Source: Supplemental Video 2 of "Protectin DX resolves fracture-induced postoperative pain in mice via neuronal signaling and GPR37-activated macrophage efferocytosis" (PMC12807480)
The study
The authors work with a mouse model of pain after tibial fracture surgery and with cultured macrophages and sensory neurons. They test what protectin DX (PDX), a lipid mediator derived from the omega-3 fatty acid DHA, does to pain and to these cells, and whether the receptor GPR37 is involved.

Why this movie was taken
It is the PDX-treated half of a pair; the companion movie shows cells given PBS (vehicle). It shows live mouse peritoneal macrophages in culture, apparently wild type (C57BL/6). Green is the calcium dye (named Fura-8 AM in the paper), used to read intracellular calcium. Red is pHrodo Red zymosan, yeast-derived particles whose dye is activated in acidic phagosomes. Single panel, both colours overlaid. The printed clock runs from 0 to 57 min over 20 frames, so about 3 min apart. Scale bar 20 µm. The PDX dose in this file is not printed; related assays used 30 nM.

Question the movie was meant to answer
In PDX-treated macrophages given zymosan, how do the calcium signal and the red particle signal behave over about an hour, and are they related in individual cells?

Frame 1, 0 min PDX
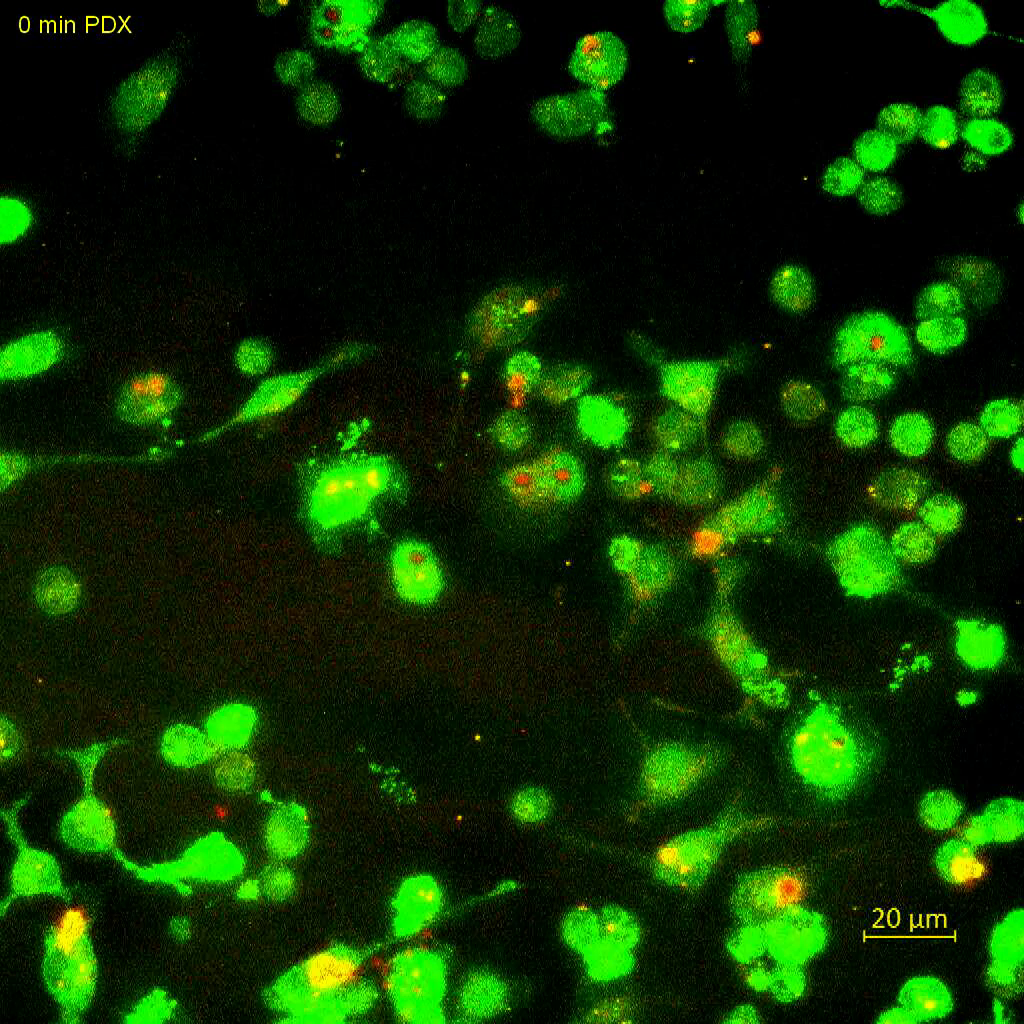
These are peritoneal macrophages, resident phagocytes that clear microbes and debris from the body cavity. In other work, they recognise zymosan's β-glucans through Dectin-1 and TLR2, wrap it in an actin-driven cup and seal it into a phagosome. Proton pumps then acidify that compartment, which makes pHrodo brighten, so its signal reports acidified cargo rather than binding alone. Cytosolic calcium, released from stores or entering from outside, can influence uptake and phagosome maturation. The experiment asks whether calcium and pHrodo signals rise together in PDX-treated cells; GPR37 is the candidate receptor, but this movie alone cannot test it.

At clock zero the population is already mixed. Some cells are spread or extend long processes, while many are small and round, either poorly spread macrophages or perhaps other peritoneal leukocytes such as B cells. A minority hold compact pHrodo-positive spots within the cell outline, so uptake and acidification have probably begun, and this is not a particle-free baseline. Calcium-dye brightness varies widely: some bright cells contain no evident cargo, and some cargo-bearing cells are dim. Dye loading and cell thickness also affect that brightness, so changes within each cell will be more informative than these starting differences.

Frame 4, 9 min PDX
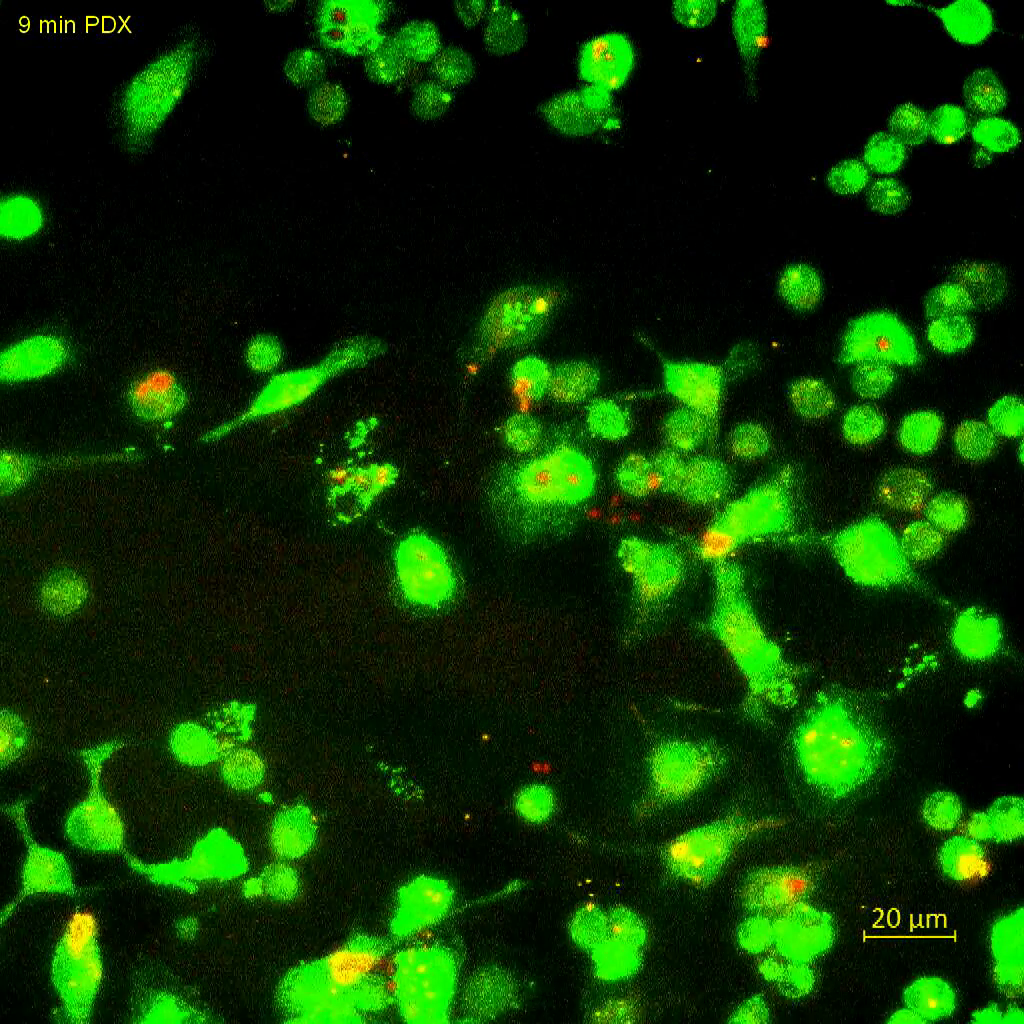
Calcium is probably rising across many macrophages, strongly in some. The cell holding two pHrodo-positive particles changes little by 3 min, then its cytosol brightens through 6 and 9 min, as do the elongated cells beside the large particle cluster. A lone elongated macrophage near the top left shows the sharpest step, a gain of about 70% between 6 and 9 min, as expected for store release or channel opening. Round cells are mixed: several packed near the centre gain a quarter or more, while others at the right barely change, so a uniform brightness shift is unlikely, though flattening or focus could contribute.

The pHrodo spots in these responders do not brighten clearly. The clearest pHrodo gain is instead in the small cargo-bearing cell at left, about 60% since time zero with only a slight calcium-dye rise, which fits phagosome acidification without a large sustained calcium increase. Faint particles appearing between cells by 6 min have probably settled there.

Two bright cells abruptly lose their diffuse dye, one in the lower-left group by 6 min and a large cargo-bearing macrophage between 6 and 9 min. Granular remnants and cargo stay in place. In pyroptosis, soluble contents escape while organelles are retained (PMC10611922); this movie does not show which death pathway acts, and zymosan or light damage are possible. Granular clusters present at the start may be earlier casualties.

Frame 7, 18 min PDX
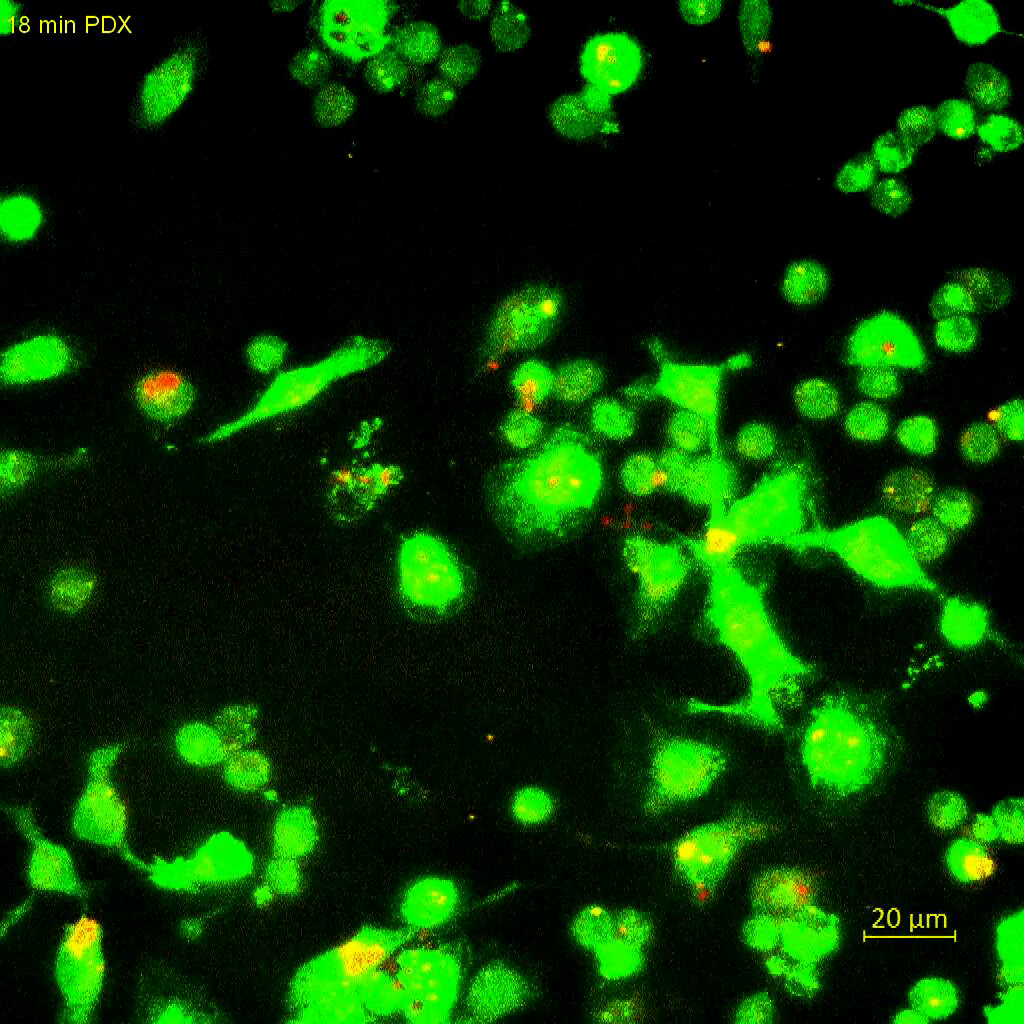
Neighbouring macrophages are converging on the large shared particle cluster, and their calcium signal keeps climbing. The elongated cell below it brightens through 12, 15 and 18 min and strengthens a side process, while the arm from the cell on the right thickens. Between 15 and 18 min, a process from the macrophage above becomes visible all the way to the cluster. This fits actin-driven reaching toward zymosan, possibly helped by calcium, although a focus shift toward the substrate could reveal arms already present. Several round cells beside this group keep brightening too.

The lone elongated macrophage near the top left behaves differently: its calcium signal falls back by 12 min and makes a smaller peak at 18 min. This is probably a calcium transient, and with one image every 3 min similar brief events could be missed in its neighbours.

The cluster shifts toward a mixed signal because calcium-dye-filled cytoplasm now overlaps it while its pHrodo signal stays level, so this is closer wrapping rather than added acidification. Most established pHrodo spots hold steady or fade, but the small cell at left keeps gaining, another 15% or so since 9 min with no net calcium-dye rise. The loose particles stay faint, as expected for cargo not yet internalised. A particle appears beside a lower macrophage by 12 min and stays there, probably newly bound.

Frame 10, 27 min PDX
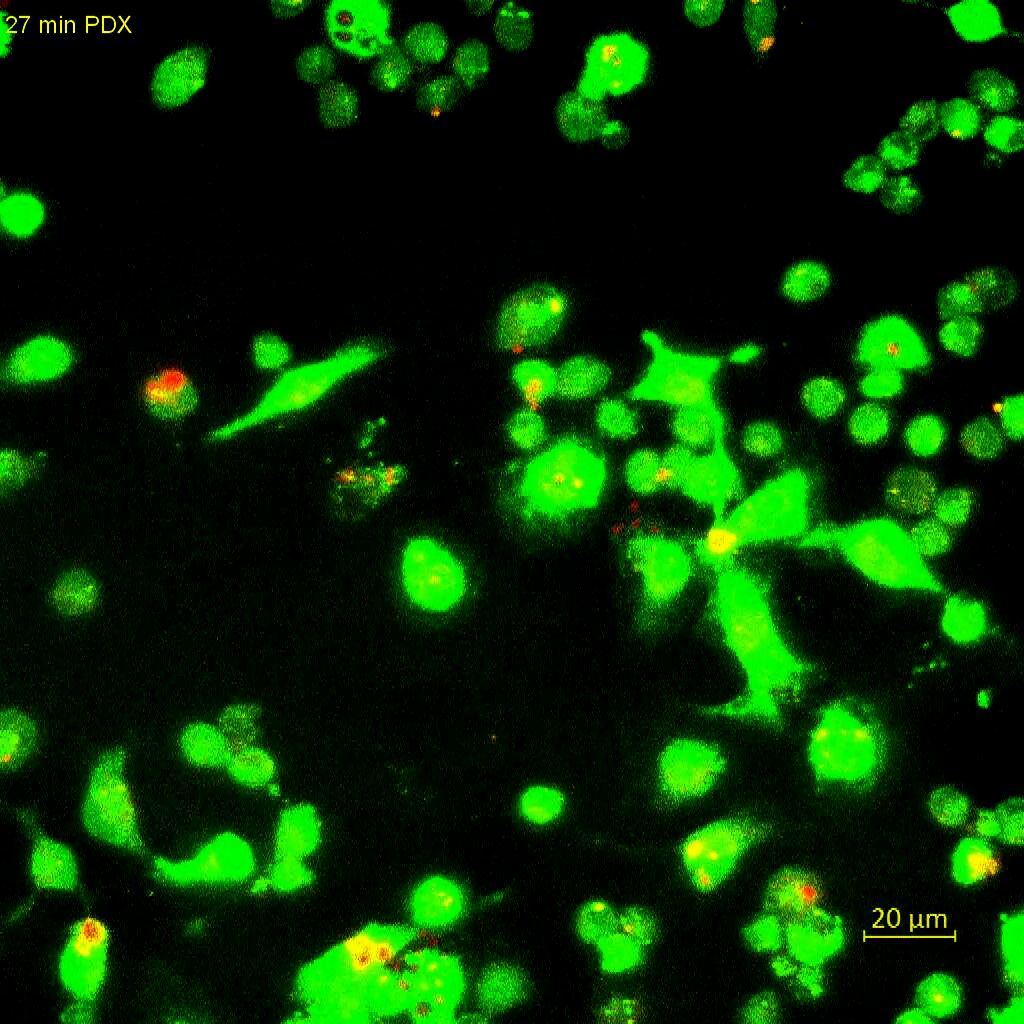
Two macrophages appear to be taking in bound zymosan. The particle held beside the lower macrophage since 12 min is still at its edge at 24 min, but by 27 min it lies within the cell outline, overlapped by dye-filled cytoplasm. The oval macrophage above the central group shortens its trailing end over several frames and draws a particle up to its body. Both fit actin-driven uptake, though neither shows a sealed phagosome.

In the large bottom group, pHrodo-positive particles now sit in round, dye-excluding holes, as expected for cargo in phagosomes. The small cell at left has roughly doubled its pHrodo signal since time zero and is now levelling off, while most other spots and the diffuse signal have faded. A general focus change or display shift would not produce that contrast, so this is the best candidate for continuing acidification in a single cell, although its own rounding could bring cargo into focus. Its calcium-dye signal has not risen with it since 18 min.

Calcium in the cells around the shared cluster appears to plateau, although near-saturated signal could hide further rises. The cluster barely changes, and nearby loose particles remain uneaten.

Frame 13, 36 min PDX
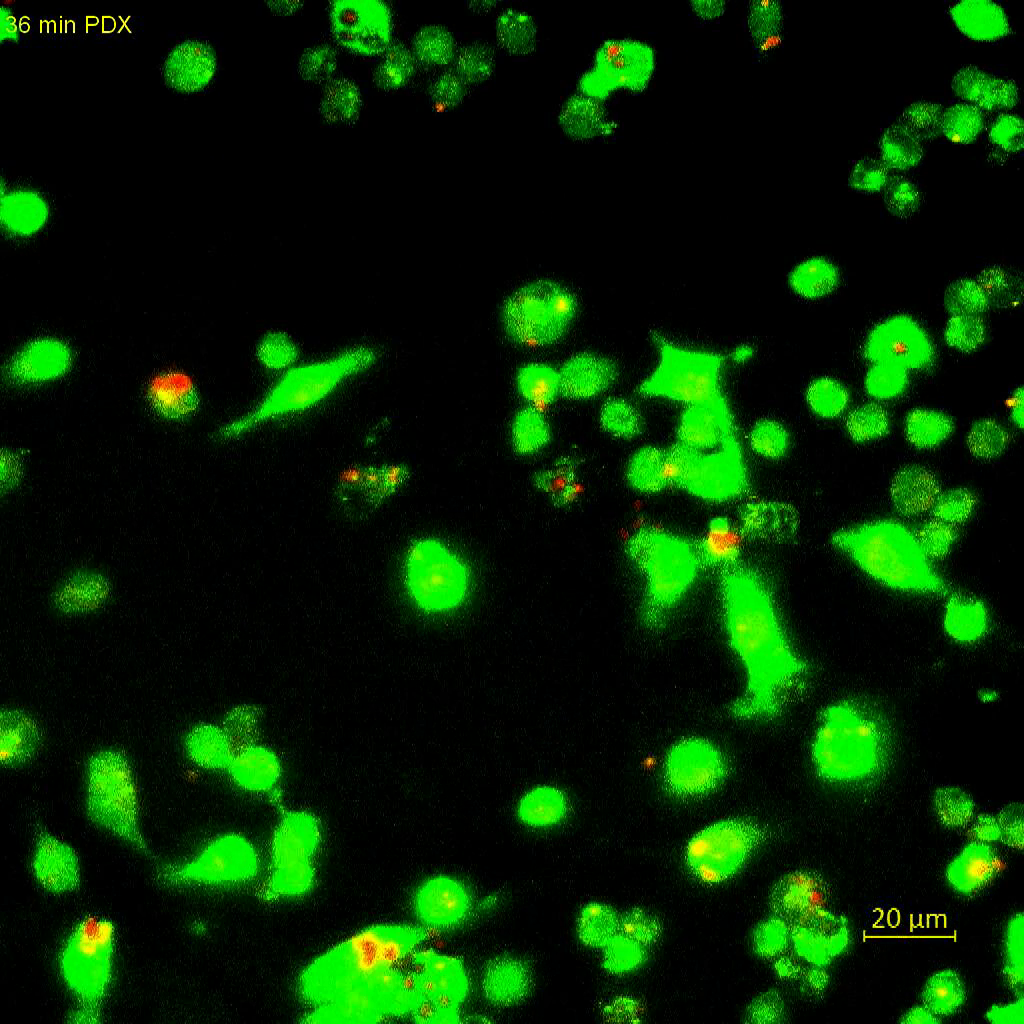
Two strongly calcium-bright macrophages lose their cytosol between 27 and 30 min, so this interval is dominated by probable membrane rupture rather than new uptake. One is a spread cell holding two particles, the other lies against the shared cluster. Both drop from bright to granular remnants within one interval, and the remnants then stay put, as in the earlier losses. High calcium before rupture fits calcium overload but does not prove it, since many equally bright neighbours survive.

The surviving macrophages then let go of the cluster. The right-hand cell retracts its arm into a short point by 33 to 36 min, the process from above breaks contact, leaving a small bright blob on the particles, and the elongated cell below draws back. Membrane debris or lost adhesion could trigger this, though the cause is a guess.

The exposed cluster and the ruptured cell's cargo look redder, but mainly because overlying dye is gone. This supports the 18 min reading of overlap rather than acidification.

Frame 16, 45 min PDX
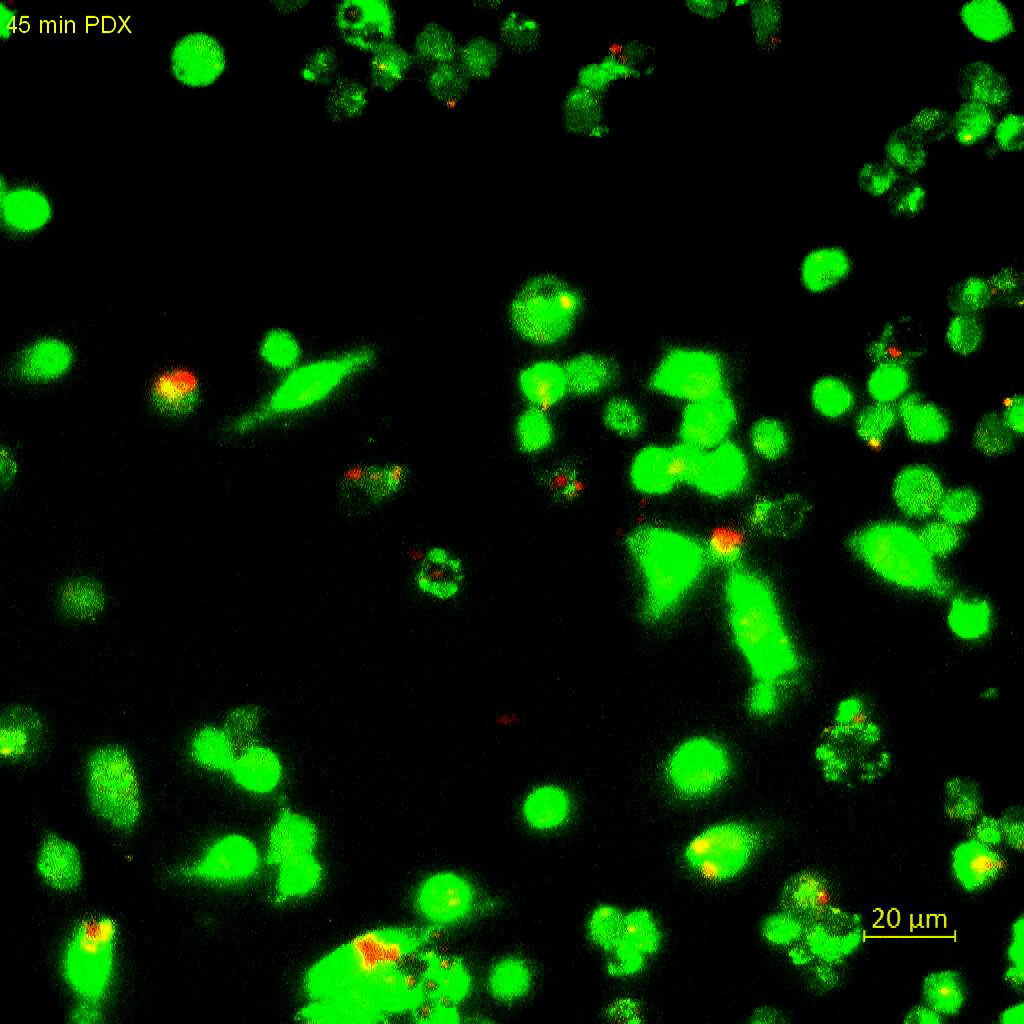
Loss of bright macrophages now dominates. Three lose diffuse dye between 36 and 39 min: the isolated rounded cell, the large cell at lower right and the cargo-bearing cell near the top. The cargo-bearing macrophage at right follows by 42 min. Each leaves granules or dye-filled vesicles, as expected from membrane rupture with organelles retained. The isolated cell carried pHrodo-positive cargo from the start, which its brightening cytosol progressively masked, and faint pHrodo spots reappear in its remnant. All four casualties therefore held at least some cargo.

The survivors are pulling in. The central spread cells lose their corners and the sheet joining them, becoming rounder by 45 min, while the elongated cell's foot narrows. Weaker adhesion or cortical contraction could explain this.

Calcium appears to rise late in some cells that were dimmer, notably a dim round cell beside the right-hand spindle cell and the once-elongated macrophage at upper left, now fully rounded, which had already shown transients. In the large bottom group, the main pHrodo patch looks redder because the calcium dye over it thins. The pHrodo signal itself is slightly lower than at 36 min, so this is unmasking rather than further acidification.

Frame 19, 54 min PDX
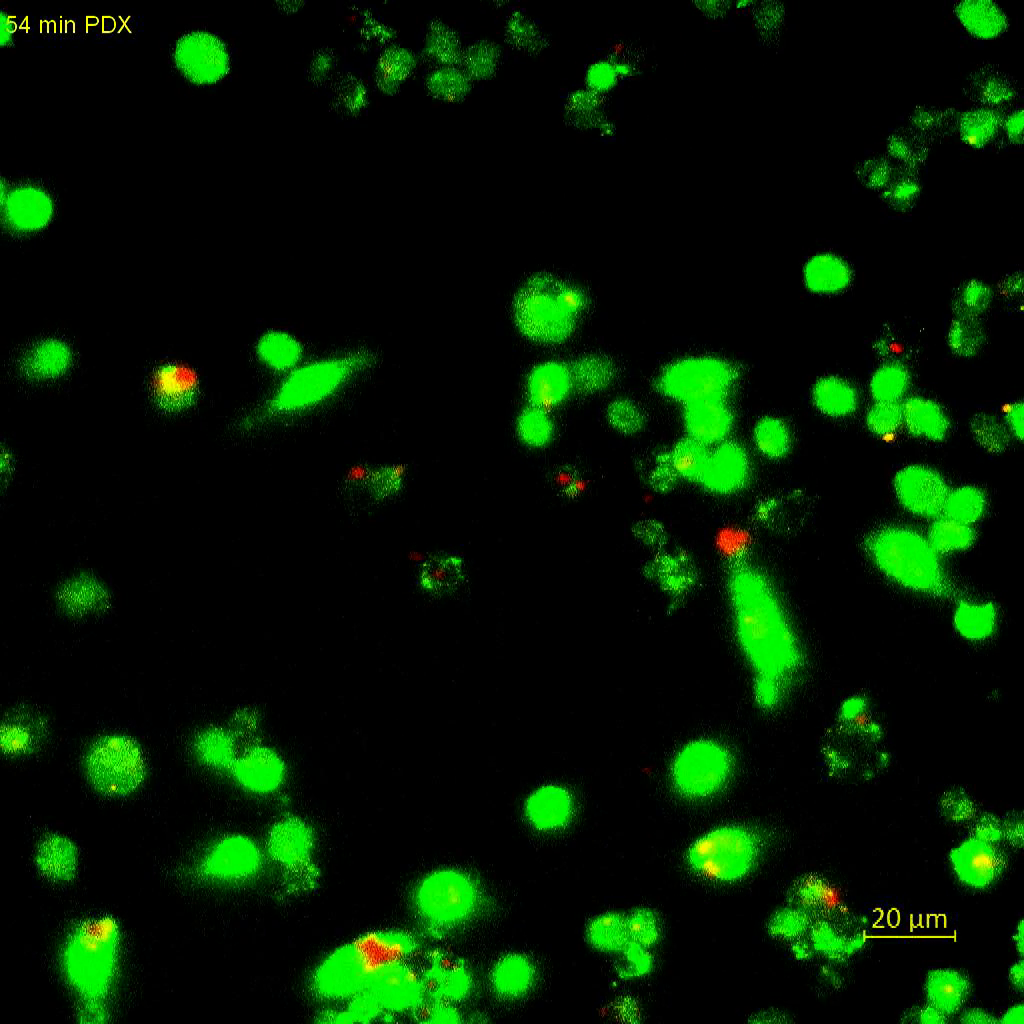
Probable membrane rupture continues, one cell at a time. The triangular macrophage beside the shared cluster loses its cytosolic dye between 45 and 48 min. The left round cell of the central group and the lower cell of the lower-left pair follow by 51 min, then the vacuolated cell at the top by 54 min. The first three leave granular remnants with little or no pHrodo signal, so a large acidified load does not seem necessary for this loss. Other cargo-bearing macrophages, including the lower one that drew in a particle earlier, survive with bright cytosol, so neither cargo nor high calcium alone predicts which cell fails. The same abrupt losses are common over this period in the vehicle-treated movie, so PDX is not needed for them; zymosan, dye loading or light exposure, shared by both conditions, are better suspects.

Survivors keep contracting: the oval lower-left macrophage rounds up between 51 and 54 min, and the large bottom cell draws in. Its pHrodo patch looks redder as the covering cytosol thins, but the patch is shrinking and fading, which argues against further acidification. The shared cluster also reddens as its dye-filled cap disappears, again mostly unmasking.

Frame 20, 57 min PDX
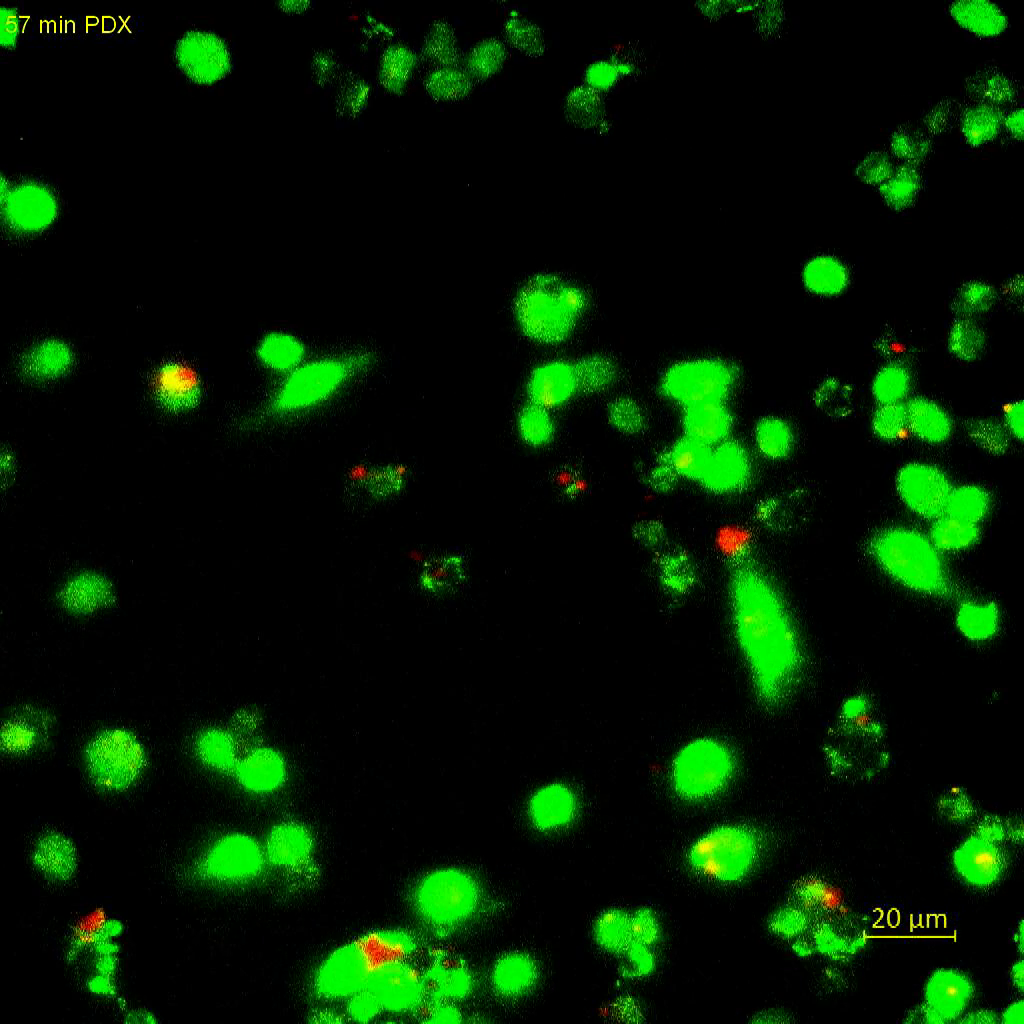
Two more cells probably lose membrane integrity between 54 and 57 min. The small round cell beside the right-hand trio collapses to a thin ring of granules with no evident pHrodo signal, while the cargo-bearing macrophage at lower left leaves dye-filled vesicles around its zymosan. A bright cell with cargo and one without fail in the same interval, again separating this loss from phagocytic load.

The lower-left cargo looks redder because its covering cytosol is gone. Cargo in the two-particle remnant also still glows long after that cell failed, so pHrodo signal here does not require an intact cytosol; phagosomes may stay sealed, or the dye may retain residual fluorescence. In the small cell at left, calcium dye brightens around the cargo while its pHrodo signal slips, so the two signals move in opposite directions there, unless focus has shifted.

At the trio, a bound particle shifts about 2 µm along the lower cell's margin toward its neighbour, perhaps carried by the cell surface, without clear uptake.

Over the hour, calcium rises early in many cells, but no consistent cell-by-cell pHrodo increase follows. In the vehicle movie, cells start much dimmer and brighten later, which fits an earlier calcium response with PDX only if dye loading and display settings match.

